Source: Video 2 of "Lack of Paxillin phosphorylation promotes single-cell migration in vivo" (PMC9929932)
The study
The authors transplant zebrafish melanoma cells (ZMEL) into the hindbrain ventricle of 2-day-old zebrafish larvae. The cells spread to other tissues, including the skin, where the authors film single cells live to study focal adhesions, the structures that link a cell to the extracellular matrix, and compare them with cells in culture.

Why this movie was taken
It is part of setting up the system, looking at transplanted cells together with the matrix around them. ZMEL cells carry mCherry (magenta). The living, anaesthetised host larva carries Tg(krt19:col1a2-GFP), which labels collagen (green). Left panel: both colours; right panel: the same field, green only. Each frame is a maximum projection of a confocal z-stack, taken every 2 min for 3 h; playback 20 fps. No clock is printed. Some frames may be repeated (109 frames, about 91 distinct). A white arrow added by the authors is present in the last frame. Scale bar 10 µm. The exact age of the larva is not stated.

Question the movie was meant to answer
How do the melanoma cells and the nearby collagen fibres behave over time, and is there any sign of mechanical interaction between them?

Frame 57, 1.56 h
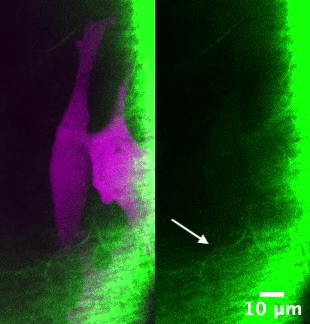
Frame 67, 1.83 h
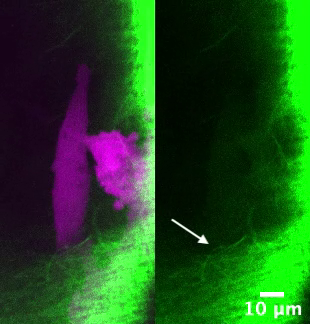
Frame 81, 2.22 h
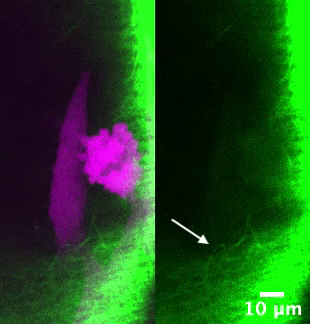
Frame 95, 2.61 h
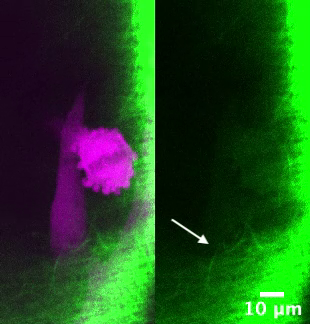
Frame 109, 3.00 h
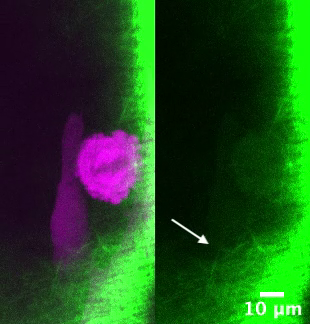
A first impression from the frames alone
Apparent mitotic entry in the skin followed by about an hour with an unsplit metaphase-like band in a persistently blebbing cell. Frames: the paired mCherry-poor spots fade, the long process is lost within minutes, patches condense into one central band by about 1.94-2.0 h, and the band persists unsplit to 3.00 h while the surface keeps blebbing. Established: interphase adhesions are dismantled at mitotic entry, and cortical defects can combine blebbing, spindle rocking and anaphase delay in cultured cells. Inference: this is a melanoma cell delayed in metaphase in living tissue, from confinement, aneuploidy, excess contractility or light stress. The movie ends before the outcome, so an hour is a minimum and may still be normal for this line.

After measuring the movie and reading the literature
Blebbing melanoma cell rocks its aligned chromosomes
One melanoma cell filmed in a living zebrafish larva pulled in its arms, lined up what are almost certainly its chromosomes within about 15 minutes, and had still not separated them an hour later, while the line swung back and forth and the cell surface bubbled.

The observation holds for one cell, and the tests that would show a delay cannot be run here: there is no DNA or spindle label, no timing for other ZMEL cells, no light-dose series and no outcome.

For the first 100 min the broader cell is a spread interphase cell with a persistent dark spot, probably a nucleolus. Between 102 and 106 min the spot goes and the long upper process is pulled in. At 108 min dark clumps appear; by 116-118 min they form one bar. The bar is fitted in all 31 distinct frames from 120 to 180 min, about 16 um long and 4 um wide, with a single dip across it. The same fit on sampled interphase frames finds only weak contrast. Chromosomes are inferred from exclusion of mCherry, but this sequence has no good rival. Repeated frames were removed, so the unsplit bar lasts at least 62 min.

The bar also swings in plane, by a median of 14 deg per 2 min and up to 59 deg, with no decline. Some of this may be tilt in a projected stack, and the error estimate is a lower bound. The surface blebs to the last frame and the outline becomes rounder. My bleb measure fell with time, but it gave similar values in interphase frames, so I do not claim a decline or any relation between blebs and swinging.

The interpretation is half supported: mitosis is, delay is not. The larva was at 28.5 C, and cultured human controls range from about 20 min in RPE1 to 59 min in HeLa. At least 72 min from first patches in a cooler fish tumour cell may be normal. Light remains possible; in RPE1 it added about 9 min and slowed alignment, whereas the main bar here formed quickly. Dark spots away from the bar until 134 min, and again later, count somewhat against full alignment. Confinement and an abnormal cortex are also open.

The source paper prints this cell in Fig. 1G and H without remark; its text treats the neighbour and the collagen fibre. Sampled frames of three other movies show no mitosis. The nearest precedent opened is BAG3 loss in HeLa, with blebbing, rocking and delay together; a review calls early mitotic blebs rare. What remains is a single example, in a living larva, of a blebbing and rocking metaphase in an undepleted melanoma cell: a new case of a known kind, and a reason for a proper timing experiment.

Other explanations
1. True metaphase delay from an abnormal cortex or spindle anchorage: about 25%. For: blebbing, rocking and delay occur together after BAG3 loss in HeLa. Against: about 20% of control HeLa cells in that study also rock. Whether blebs drive the rocking here is untested, since the bleb measure failed its control.
2. Light-induced delay: about 15%, overlapping with 1. For: repeated two-colour z-stacks for 3 h; the neighbour also retracts. Against: in RPE1 the excess was about 9 min (28.8 versus 19.8 min with ascorbic acid) and alignment was slowed, whereas the main bar formed about 10 min after the first patches. The off-plate spots weaken that last point. Dose unknown.
3. Confinement by skin and collagen, as a cause within 1. For: slow rounding, pressed against the neighbour. Against: elongated HT1080 divisions in 3D collagen were not hindered, with plates of 12-18 um like this one.
4. Late-joining chromosomes holding the checkpoint: about 10%. Off-plate spots at 112-134 min fit, but vesicles or bleb bases fit too, and such spots are also found late.
5. Dying cell: under 3%. Outline area falls during rounding (about 4200 to 2730 px at 142 min) but then rises to 3520 px; no fragmentation, coherent bar.
6. Apparent rocking from tilt in a maximum projection: may add to the angles; shifts of 30-40 deg are nevertheless plain by eye (frames 99 to 100, 91 to 93 to 94).

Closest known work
Nearest: PMC4619738 (opened). BAG3/HSPB8/p62 loss in HeLa gives metaphase blebbing, spindle rocking and delay (about 90 versus 59 min). Same: blebbing, rocking, long unsplit metaphase. Differs: depleted human cells in culture with DNA and spindle labels and known outcome. Left as new: one undepleted melanoma cell showing blebbing and rocking in a living larva; delay is not shown.
PMC6395754 (opened): higher cortical tension delays anaphase (36.5 versus 21.5 min); tension unmeasured here.
PMC7423972 (review, opened): blebs 'rarely seen in early mitosis', induced by raised contractility; confinement can prolong mitosis.
PMC10620154 (opened): light prolongs mitosis in RPE1.
PMC4872764 (opened) and PMC7887597 (opened): cancer-cell division in collagen gels; progression not hindered in the first.
PMC9287415 (opened): BRAF V600E zebrafish melanomas are tetraploid; BRAF did not change mitotic duration in RPE1, which speaks against BRAF alone as a cause of delay.
PMC8610417 (opened): title reports BRAF V600E mitotic arrest in human melanocytes; no comparable durations in the passages read.
PMC3654962 (opened): intravital mitosis in colorectal tumours; no usable in vivo duration in the passages read.

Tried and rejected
Hidden anaphase in the last frames: rejected, one dip throughout. Swings following the cell outline: no positive correlation (r = -0.29, n = 30), though the axis is poorly defined once round. A measured decline of blebbing: withdrawn, because interphase frames give bleb fractions as high (0.03-0.11). The inference that blebs cannot drive the rocking: withdrawn with it. Large plate as a sign of tetraploidy: not usable. A first threshold for the bar was unreliable where collagen overlaps and was replaced by the bar fit. Any effect of this mitosis on the bending fibre was not measured.

